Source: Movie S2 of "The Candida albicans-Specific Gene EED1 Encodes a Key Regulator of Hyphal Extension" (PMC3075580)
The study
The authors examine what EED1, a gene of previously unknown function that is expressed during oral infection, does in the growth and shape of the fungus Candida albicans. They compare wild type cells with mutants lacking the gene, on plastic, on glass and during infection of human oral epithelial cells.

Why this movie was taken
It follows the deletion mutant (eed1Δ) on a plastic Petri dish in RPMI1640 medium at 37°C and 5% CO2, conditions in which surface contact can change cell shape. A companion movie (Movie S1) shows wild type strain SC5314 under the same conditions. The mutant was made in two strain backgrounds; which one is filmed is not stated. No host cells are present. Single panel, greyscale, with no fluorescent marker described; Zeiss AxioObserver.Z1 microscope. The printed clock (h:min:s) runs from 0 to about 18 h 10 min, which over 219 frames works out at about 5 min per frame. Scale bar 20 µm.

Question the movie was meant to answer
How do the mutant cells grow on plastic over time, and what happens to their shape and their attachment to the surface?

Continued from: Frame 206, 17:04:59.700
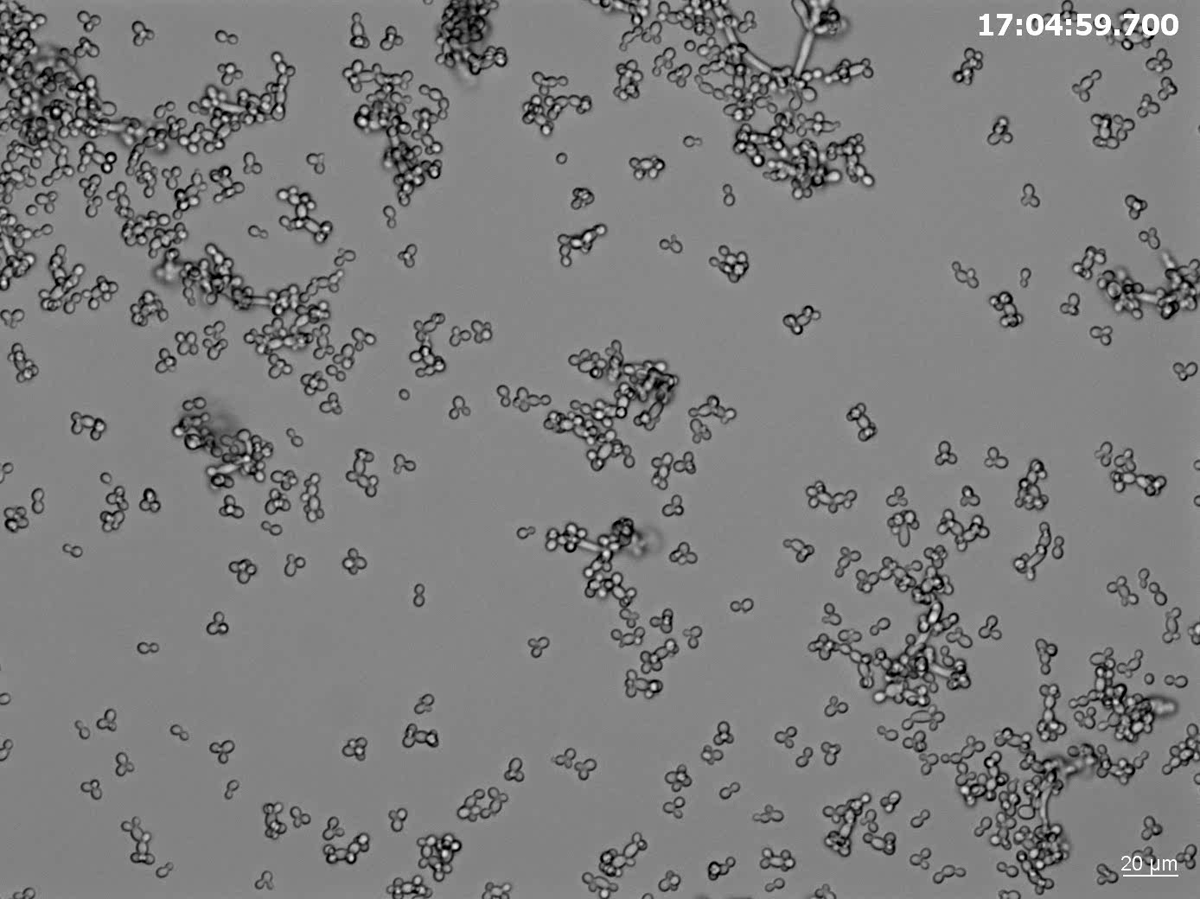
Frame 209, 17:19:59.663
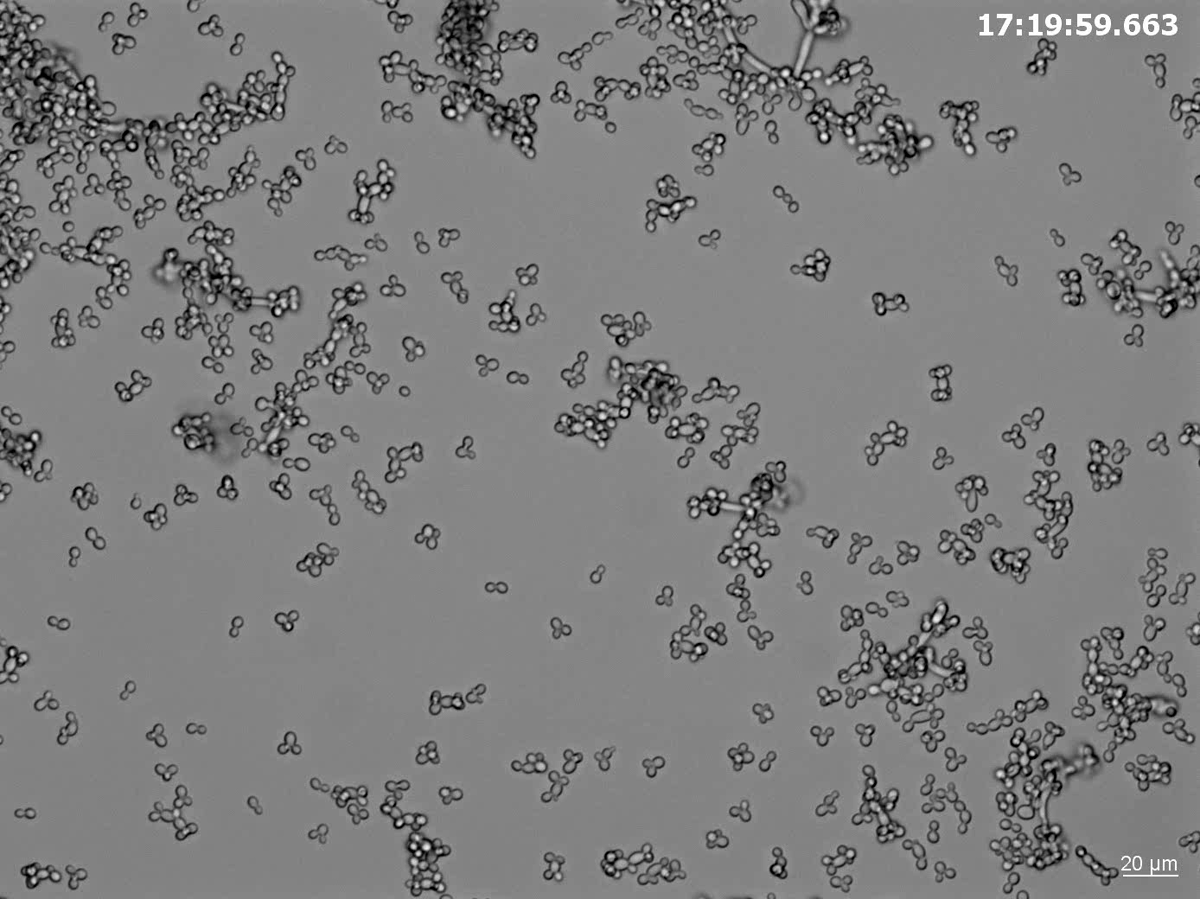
The mutant's pivoting contacts are now giving way, which supports the idea that a few cells hold each captured piece until flow swings it clear. The tube-bearing group that had swung around the out-of-focus clump was free by 17:15, after roughly 35 minutes of contact, while the clump stayed put. The piece freed from the left-hand cluster drifted into the top cluster by about 17:15 and is swinging round its edge, and a budded chain beside it separated by 17:20. The large mass at the upper cluster lost its crescent by about 17:10, slid along the cluster's edge at about 2 µm/min and still appears to touch it.

Buds also leave tubes that themselves stay in place: the left-hand tube lost the budded clump around its end, and the cells gathered at the upright tube in the lower-right cluster had gone by 17:10, so that capture was brief. Septum cleavage or simple loss of contact would both fit.

Below the centre, the tube-bearing group passed the slower row at about 4 µm/min, keeping its shape. The central cluster held while shedding a budded group. Dispersed cells remain yeast-like, without new long tubes.

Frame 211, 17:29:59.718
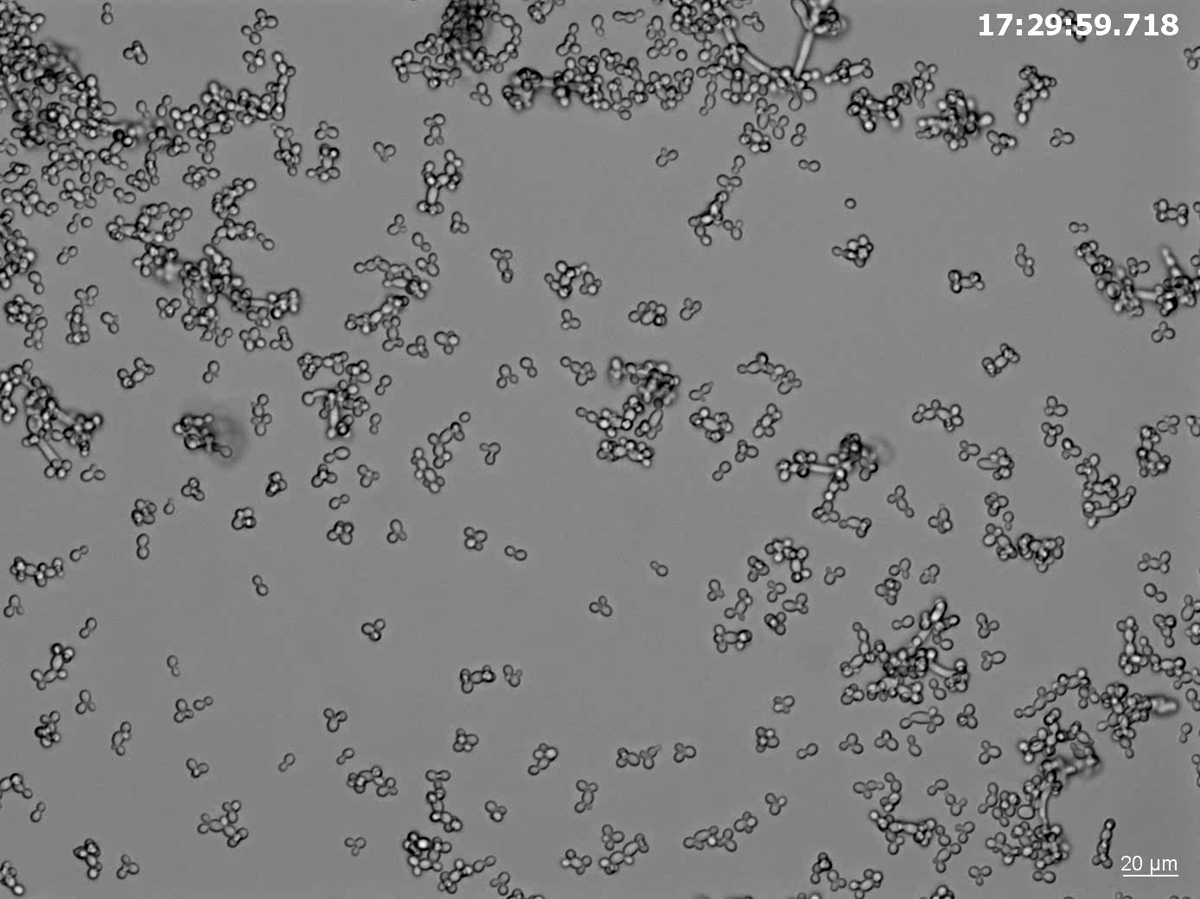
The mutant's captured masses are now letting go, and several come apart as they do, so cohesion within a piece proves little stronger than its hold on a neighbour. The large mass at the upper cluster split by 17:25, and its dense part drifted clear at about 2.5 µm/min, leaving a budded chain behind. The tube-bearing piece at the top cluster swung nearly level, was clear of it by about 17:30, and closed up with loose yeast downstream.

Below the centre, the tube-bearing group outran a budded clump (about 3.4 against 1.6 µm/min), then met two slower groups. Speed differences thus both separate and gather cells, with no need for active aggregation. The central cluster and out-of-focus clump held, though a budded piece split at the former's edge.

Another tube-bearing cluster entered from the left, so immigration still inflates numbers. Its tube probably formed earlier; none of the dispersed yeast shows a new one.

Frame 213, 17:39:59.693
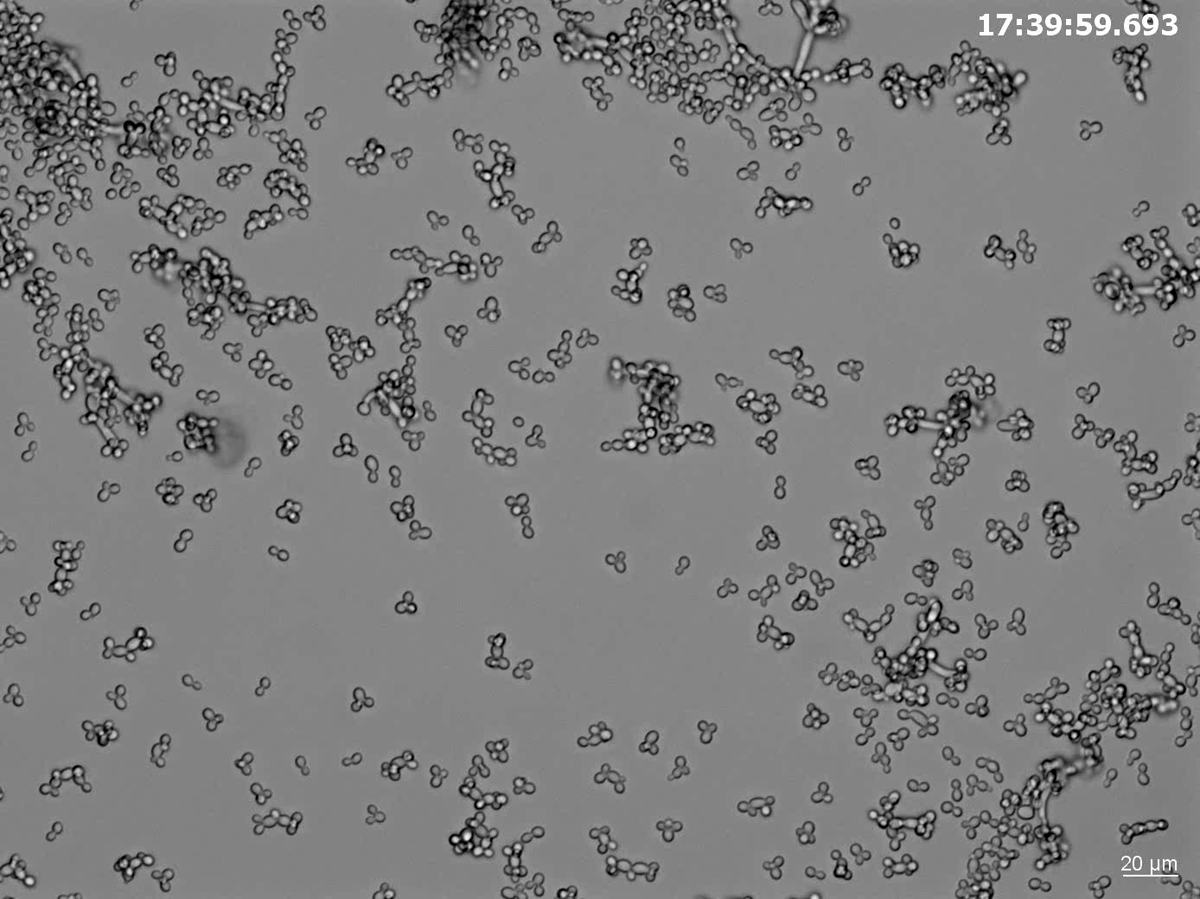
The mutant's contacts remain short-lived, and the same moving pieces keep shedding and catching cells, so the population stays a loose, drifting yeast culture. The tube-bearing group right of the central cluster kept its rigid tube while travelling at about 4 µm/min. It left the two slower budded groups it had met by 17:35, so that contact was probably only touch, then by 17:40 closed on a crescent and another group moving at about 1.6 µm/min.

The tube-bearing cluster that entered from the left approached the out-of-focus clump at about 2 µm/min, and a narrow gap still separates them. Another tube-bearing part separated from its budded crescent. The elongated piece that left the top cluster moved on at about 2.4 µm/min and now abuts the loose yeast of the upper cluster, confirming that it was free.

The central cluster again held while a lower budded piece swung along its edge, so its anchorage probably lies in only some cells. The dispersed yeast still shows no new long tubes.

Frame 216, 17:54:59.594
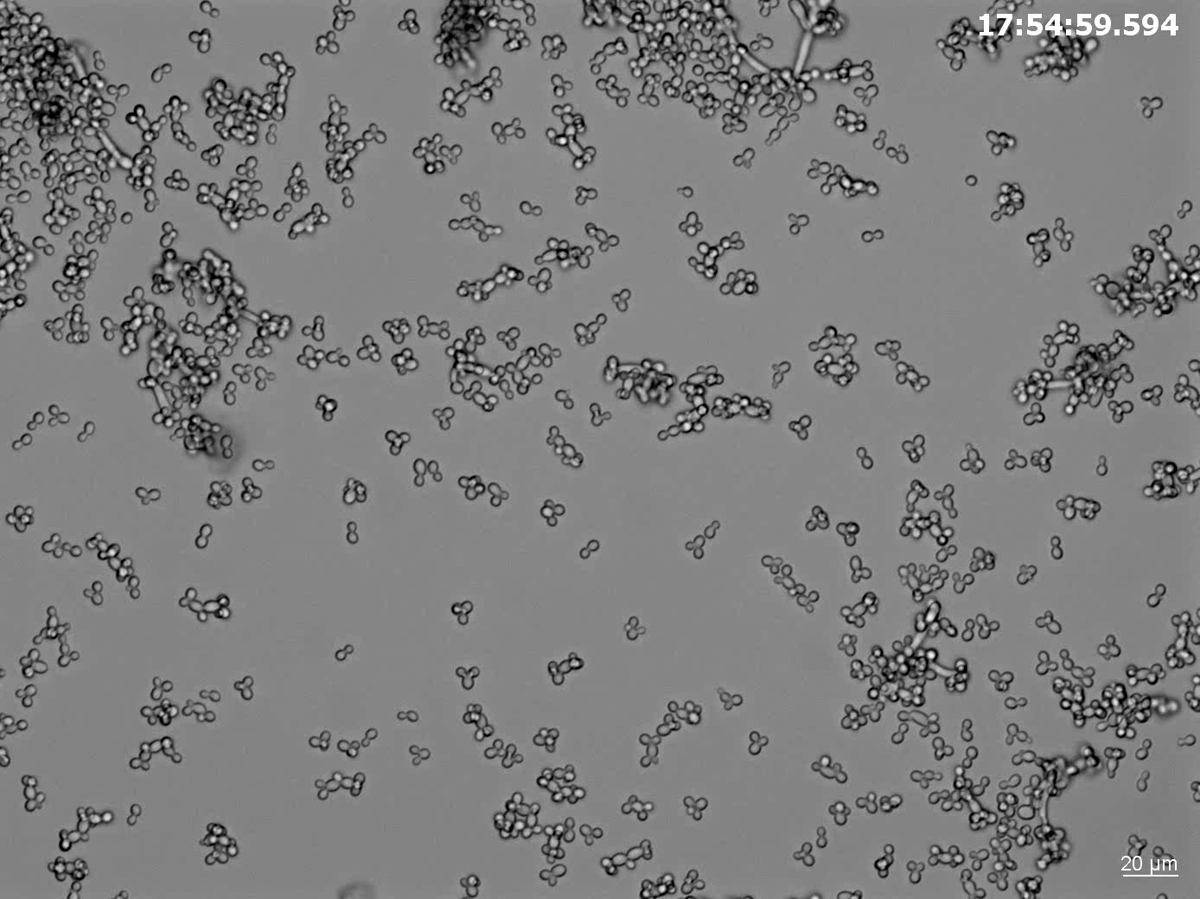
The mutant's old tubes now act as hinged arms: flow turns them and strips off budded yeast, while the tubes themselves persist. In the upper-left cluster, a tube that lay nearly level swung downward, and the budded mass beside its end stood clear by 17:50. The tube's end was blurred during the swing and sharp by 17:55, so it was probably turning above the plastic, held only at its base.

The lower piece of the central cluster was likewise pulled downstream, and by 17:55 it was barely joined, if at all. The dense part turned but stayed put, which supports patchy anchorage.

The tube-bearing cluster from the left closed its gap to the out-of-focus clump at about 1.5 µm/min, slowed, and now touches both that clump and the left-hand cluster, so obstacles still catch drifting pieces. At lower right, another tube-bearing group met the lowest cluster, beside its old curved tube. The scattered progeny remain budding yeast, without new long tubes.

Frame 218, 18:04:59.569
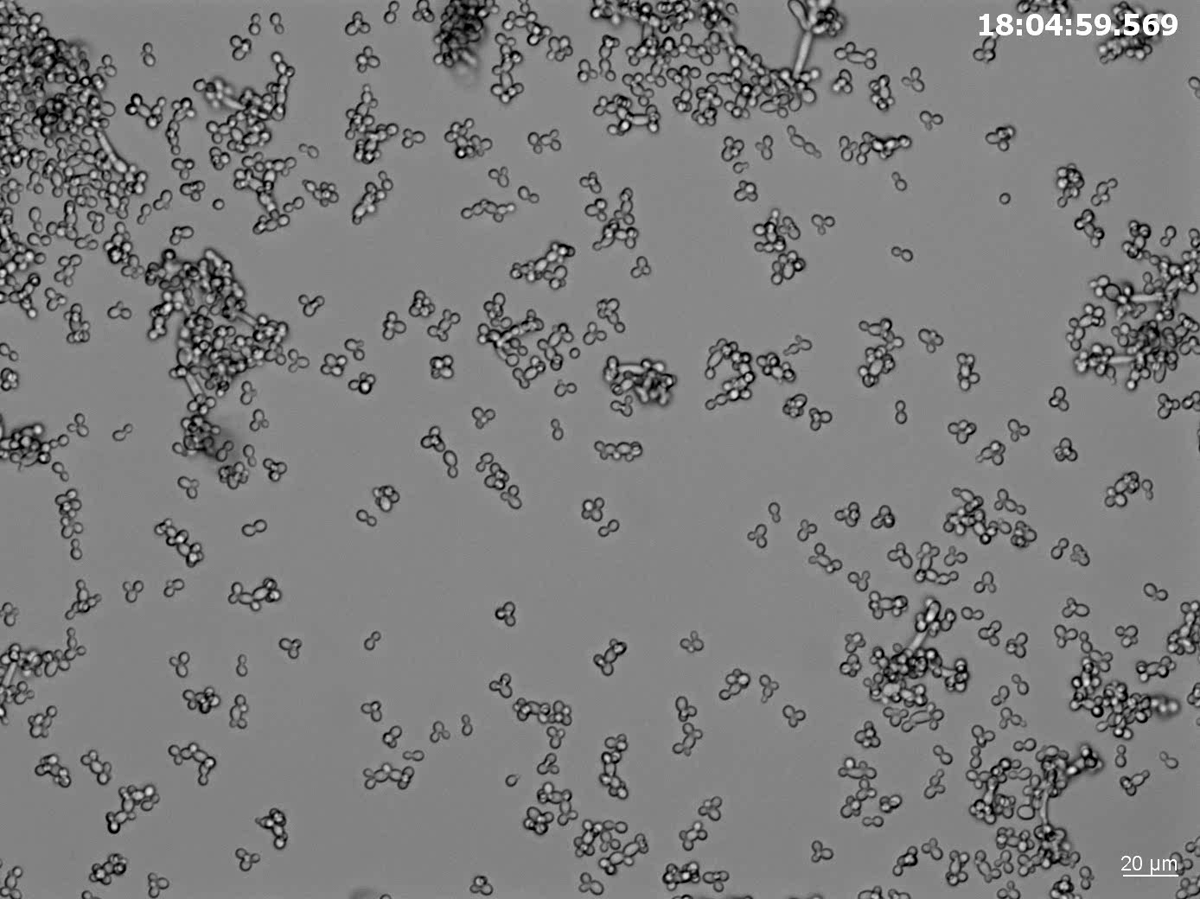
The mutant ends much as it has behaved for hours: a drifting yeast population, with a few anchored clusters that catch and release pieces. The lower piece I called barely joined to the central cluster was clear by 18:00. It then curled into a crescent and left a small group ahead of it, while the dense part stayed put, again fitting patchy anchorage. The upright tube in the upper cluster held its position as the budded side chain near its base broke away in two pieces by 18:05.

Capture continues. A tube-bearing cluster drifted at about 2 µm/min and closed up with the cluster at the right edge, whose enlarged cell stayed in place. On the left, the captured cluster still touches both neighbours, its tube shifted between them. Another tube-bearing group entered from the left.

No dispersed group shows a new long tube. Tube initiation without maintenance remains the best reading. In the companion wild-type movie hyphae keep extending and their mat stays in place, so the loose drift belongs to the mutant here, though changed shape alone could cause it.

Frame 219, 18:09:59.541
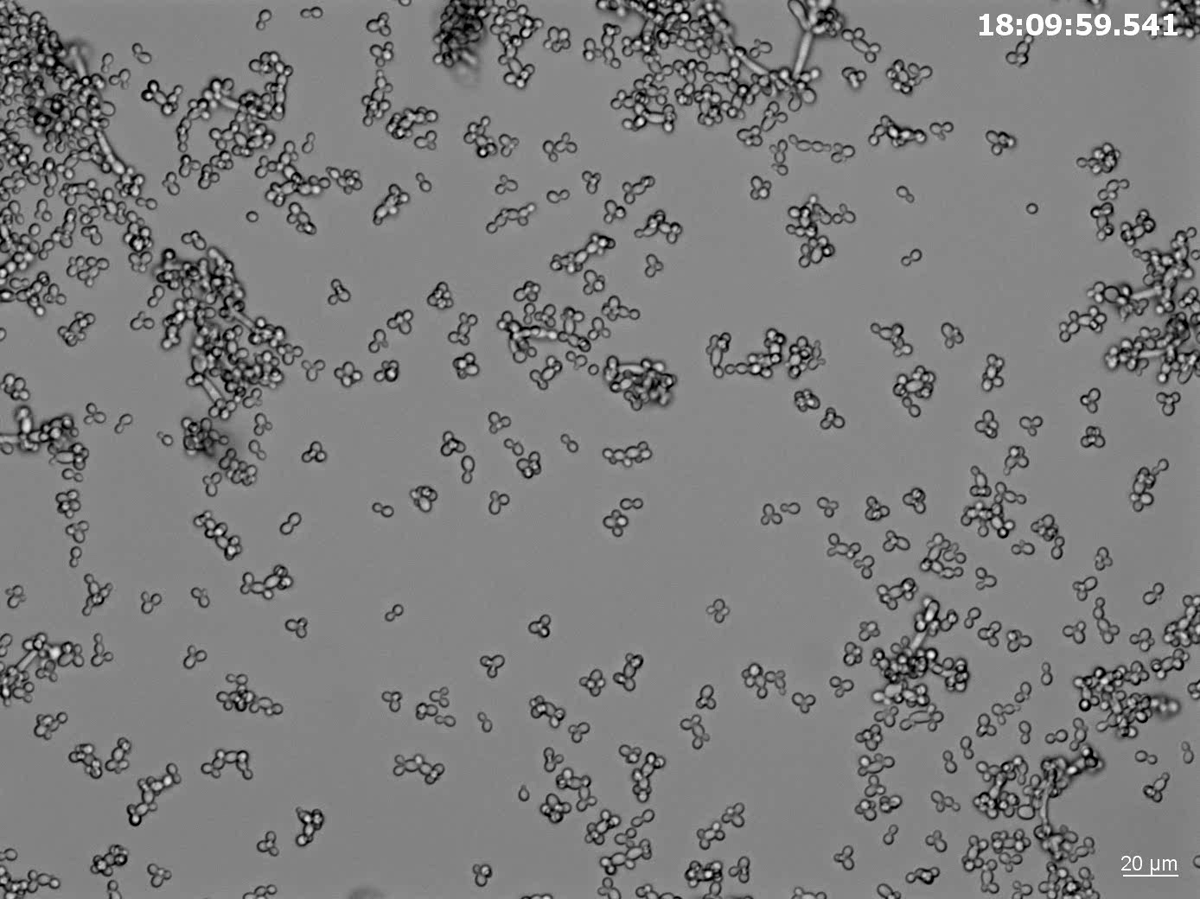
The mutant closes the film as budding yeast that flow keeps splitting and regrouping, with no late return to tube growth. A budded clump right of centre parted from its chain, moving at about 3 µm/min while the chain made about 1, and ran up against a two-cell group. Unequal drift thus again breaks one contact and makes another. The crescent shed by the central cluster unfolded and nearly closed on the small group it had left behind, while the dense part stayed put as an elongated budded group drifted beneath it.

The tube-bearing cluster I described as closing up with the right-edge cluster kept sliding at about 2 µm/min, past the stationary enlarged cell, so it is not yet lodged. The left-hand captured cluster's tube appears to have swung off the out-of-focus clump.

Tubes persist only as older structures. The film therefore supports initiation without maintenance; whether EED1 also acts directly on adhesion remains open.

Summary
The *eed1Δ* cells start hyphal growth, fail to sustain it, and return to budding. At clock zero, sparse yeast already carried stubs, most of which lengthened into narrow tubes; one reached about 25 µm. From about 1 h 35 min tips swelled beyond constrictions, and from about 2 h 20 min side buds formed, mostly beside constrictions. Polarised growth had probably shifted from one held tip to repeated new bud sites. By 4 h 40 min budding dominated, while old tubes persisted.

Budded groups then dispersed. A budded pair left the upper cluster at about 3 h 40 min, a lower-left cluster lost a tube-bearing arm at 6 h 45 min, and the central cluster lost two arms by 7 h 35 min. By 11 h 40 min small yeast groups were scattered across the plastic. Through 18 h 10 min, groups moved the same general way at about 1–5 µm/min, mostly near 1.6, probably carried by fluid, and repeatedly lodged, pivoted and parted. Some clusters stayed anchored. Division, shedding and immigration all probably raised numbers, so counts give no growth rate. I saw no new long tubes on dispersed cells.

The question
The movie answers the shape question clearly: mutant cells form germ tubes, then bud as yeast and stay that way. The frames at 0 h, 2 h 20 min, 4 h 40 min and 11 h 40 min show the sequence, and 18 h 10 min shows no reversal. In the companion wild-type movie, round cells form tubes that extend into a hyphal mat, with no visible return to yeast. Other work also reports germ tubes without elongation and a switch back to yeast in eed1Δ (PMC8222383).

It answers attachment partly. Many progeny move freely, as the series from 15 h to 18 h 10 min shows, yet part of the central cluster holds its place throughout, so attachment is uneven, not absent. The wild-type mat stays in place, so loose drift is specific to the mutant here. The wild-type field was denser and began at an earlier stage, flow was not controlled, adhesive force was not measured, and no complemented strain is shown. Loss of hyphae alone could explain the drift without a direct effect on adhesion.

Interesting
1. Reversion began at tips, then at sites beside constrictions. Loss of tip polarity may precede bud-site selection near septa. I am confident of the order at most tubes, less of the mechanism. Mlc1–GFP, a septin marker and calcofluor would test it; restoring Ume6 could show whether maintenance is rescued.

2. Dispersed yeast made no new long tubes on fresh plastic. They may remain unresponsive to induction, or respond unusually strongly to farnesol or spent medium; the denser wild type stayed hyphal, so depletion alone is unlikely. The observation is firm, the cause open. Moving late cells to fresh medium, and giving wild type conditioned medium, would separate these.

3. Anchorage was patchy: the dense part of the central cluster stayed while its edges pivoted away. Adhesins deposited during the early tube phase might persist on founder cells. This is a guess; trapped debris or plastic irregularities could also explain it. Als3 and Hwp1 staining with lineage tracking in a controlled flow chamber would test it.

